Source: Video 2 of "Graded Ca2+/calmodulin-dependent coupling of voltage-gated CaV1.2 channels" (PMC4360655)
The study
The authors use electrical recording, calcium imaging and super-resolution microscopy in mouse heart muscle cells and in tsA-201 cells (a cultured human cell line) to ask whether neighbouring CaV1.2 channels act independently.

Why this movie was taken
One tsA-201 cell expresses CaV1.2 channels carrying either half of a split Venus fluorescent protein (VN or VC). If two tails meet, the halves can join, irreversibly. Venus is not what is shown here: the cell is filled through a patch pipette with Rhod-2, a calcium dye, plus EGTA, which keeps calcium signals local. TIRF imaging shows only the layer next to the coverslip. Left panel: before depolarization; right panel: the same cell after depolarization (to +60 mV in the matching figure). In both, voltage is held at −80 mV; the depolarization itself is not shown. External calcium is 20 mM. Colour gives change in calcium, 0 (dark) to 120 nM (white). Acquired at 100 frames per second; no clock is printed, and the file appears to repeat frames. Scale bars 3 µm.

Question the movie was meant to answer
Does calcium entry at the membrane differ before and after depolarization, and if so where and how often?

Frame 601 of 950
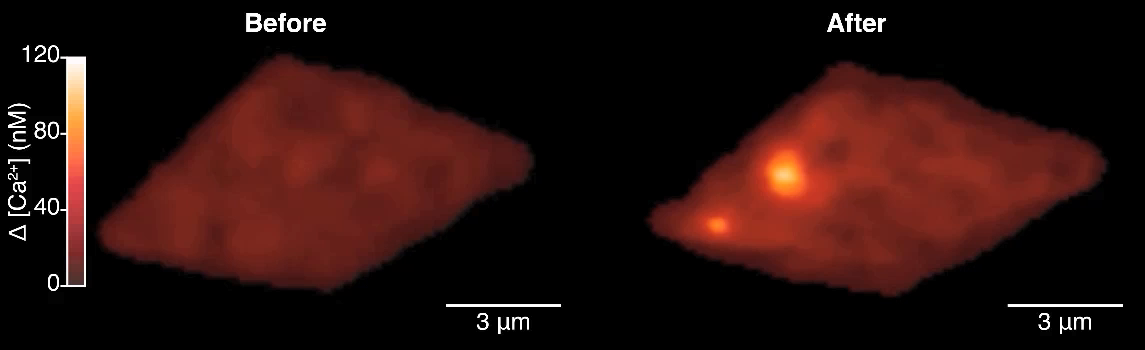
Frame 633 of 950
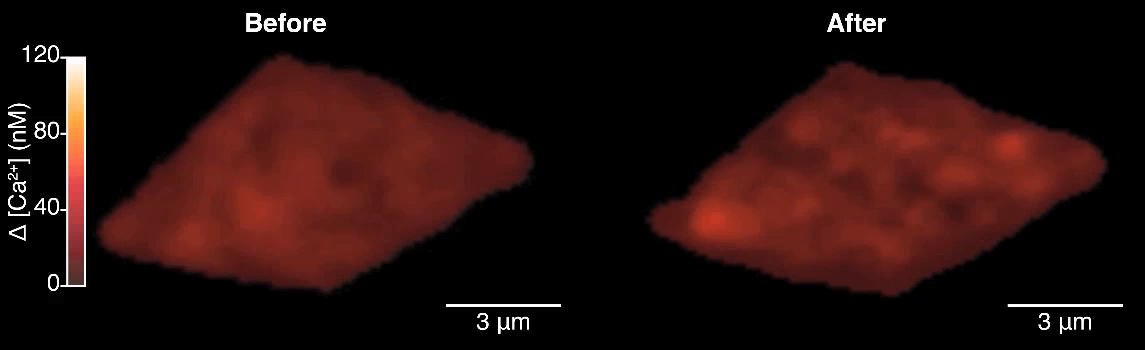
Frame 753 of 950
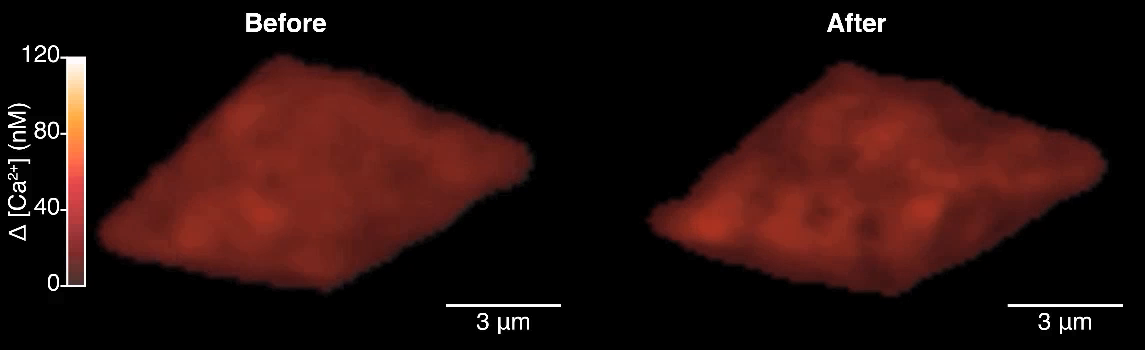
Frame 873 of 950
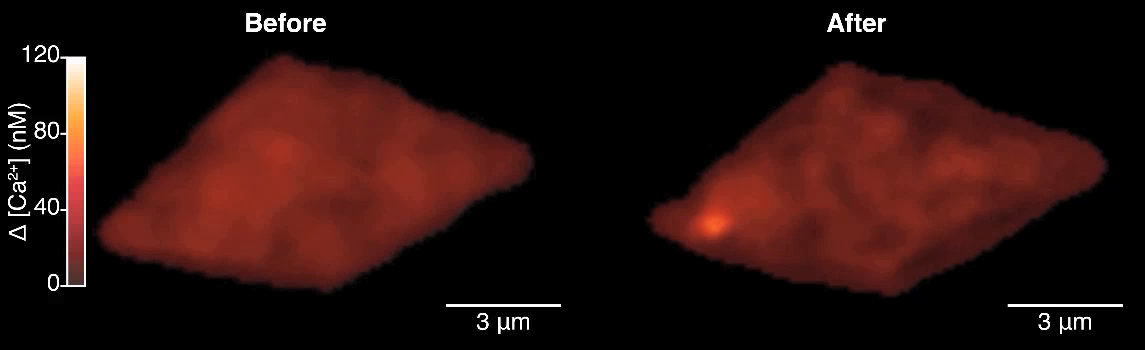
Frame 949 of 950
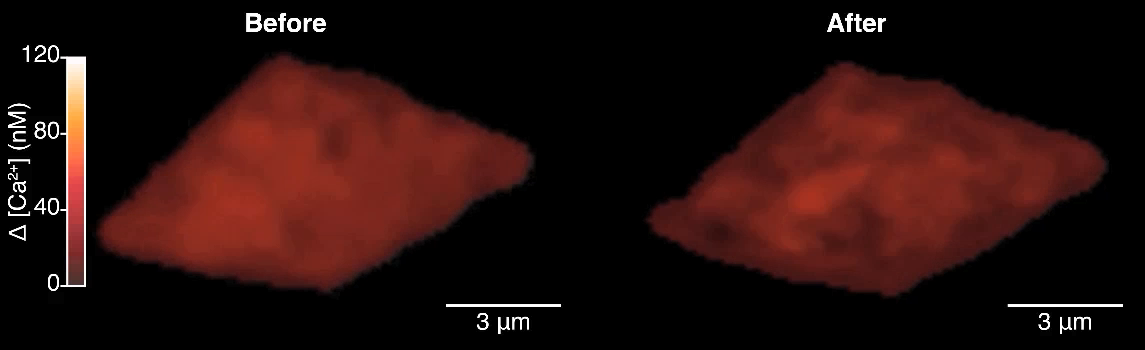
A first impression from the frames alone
A resting site switches on late and then stays intermittently active without the depolarization. The Before membrane shows no compact event for about 8 s, then one place fires at frames 813 and 829 and again weakly near the end. Four events packed into the last stretch look more like a change of state than rare openings spread evenly. Since an irreversible bond would give lasting activity from the moment it forms, one speculative reading is that two tails joined spontaneously at rest during this recording. Entry into a persistent gating mode, or help from the slowly rising local calcium through calmodulin, would look similar. One channel that naturally bursts is the simplest alternative.

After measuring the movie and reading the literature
One resting calcium site flickers late
In the recording made before depolarization, one spot on one cell lets in four very brief puffs of calcium in the last 1.4 seconds of about 9.5; the paper already plots this spot as an uncoupled site, and nothing seen shows that two channels joined there.

CaV1.2 channels held at -80 mV open rarely; each opening lets in a local puff of calcium, a sparklet. The reader saw one place in the Before panel start late and wondered whether two channel tails had locked together. The tests that would decide this (Venus at the site, untagged tsA-201 cells, a blocker, minutes of Before recording) cannot be run from these files. What follows concerns one site in one cell.

Seen: four of four candidate events, at frames 813, 829, 915 and 923, are real, about +49, +46, +18 and +21 nM on noise of 1.7 nM. Nothing else in the Before cell passes the noise extremes. They share one position to about 0.3 um, each one decoded frame long. Earlier rises there reach only 9.7 nM, though frame 231 could be a weak opening. 'Stays active' means two pairs of flickers.

The fusion reading is not supported. The events are near elementary size (~38 nM), whereas strong After sites are larger and longer. The paper circles this spot as site c, plots its late events and gives kappa 0.00 in both panels, though on few events. The mapped After position has three runs, two with events at neighbouring site b and one, reaching 60 nM, about 0.4 um away; that last one is ambiguous. In the one CaM1234 cell shown, a site steps on at rest and is off After, although CaM1234 prevents fusion.

Measured against my own reading: as independent openings the clustering has p=0.0004, as two bursts 0.02, as one episode 0.15. None of 13 comparison sites is silent for the first 85% of its recording; two of seven myocyte sites start after about 31-34%. Those sites are mostly busier, but I do not claim that such late onset is general. Some do the mirror image: one After site fires only in frames 131-161. The site baseline sits 5-7 nM above the cell median, while most of the slow rise is panel-wide.

Best explanation (about 0.7): a rarely opening, uncoupled channel that bursts briefly, caught late in a short window. Channel identity and bursting are inferred. A gating-mode change (0.12) cannot be excluded; fusion is unlikely (0.05). Resting sparklets before conditioning are reported for CaV1.3 with the same design and CaV1.2 without split Venus. Only the timing at this one site is unreported in the passages read. The finding is real, already plotted, and ordinary.

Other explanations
1. Spontaneous irreversible joining of two tails at rest (the reader's reading): 0.05. Decisive test, site-resolved Venus with calcium, is absent. For: interactions at -80 mV are called rare, not absent, and some cells were picked by weak pre-existing Venus (22618-character passage); the 60 nM After event at 587 may lie at this site. Against: near-elementary events, kappa 0.00 in both panels, no sustained activity After. Also 1 of 1 CaM1234 cell shown has a site that steps on during its Before trace and is off After, although CaM1234 prevented fusion; those channels still carry the tags.
2. Entry into a higher-activity gating mode: 0.12. For: the uneven timing and 0 of 13 comparison sites this late. Against: only four brief openings. It overlaps the favoured explanation.
3. Help from rising local calcium via calmodulin: 0.04. For: site baseline 5 nM above the cell median before the first pair, 7 nM after. Against: the rise is mostly panel-wide and may be dye loading or drift (inference); no step precedes 813.
4. Artefact (noise, splice, compression): 0.03. Against: four spot-like events at one place, no comparable extremes elsewhere, no repeated decoded frames.
5. Membrane movement, a channel arriving in the membrane, or another calcium source: 0.06. Not tested.

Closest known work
PMC4360655 (source, opened): the same cell and site, plotted with kappa 0.00. What is left as new: only the onset timing and pairing of four events at one site.
PMC4869912 (opened, passages; nearest other paper): CaV1.3 short isoform, same Venus design; sparklets at -80 mV before depolarization, more after; Before nPs 0.07 in control and 0.12 with CaM1234, called similar. Same: resting activity before induced fusion that does not need calcium-bound CaM. Differs: other channel, onset timing not treated in the passages read.
PMC6407617 (opened, passages): CaV1.2 sparklets at -70 mV in tsA-201 cells without split Venus, with PKCalpha. Same: resting sparklet sites without tag fusion. Differs: timing not treated; many sites are coupled.
PMC9705771 (opened, review): persistent, coupled sparklets; lists the 'stuttering persistent' sparklet paper.
PMC3974850 (opened, passages): bladder muscle sparklets; general existence only.
PMC2151539 and PMC1180225 (Navedo 2006, 2005): could not be opened; leads by title only.

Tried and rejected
Repeated frames as artefact: no identical consecutive decoded frames, no alternation. Earlier small events (227/231): below the noise extremes, not excluded as sub-elementary. Local step in calcium before the events: none clear, small site excess noted. Site c active After as a sign of fusion: 3 runs, mostly beside or with site b. Before positions matching After sites a, b and tip: 0 of 3 with events over 18 nM, while the same trace measure finds events at 6 of 6 active After sites. Claim that strict late onset is general: dropped, 0 of 13 sites match. Event p value: depends on whether pairs count as independent. Not done: even frames, blocker, longer recording, Venus at the site.

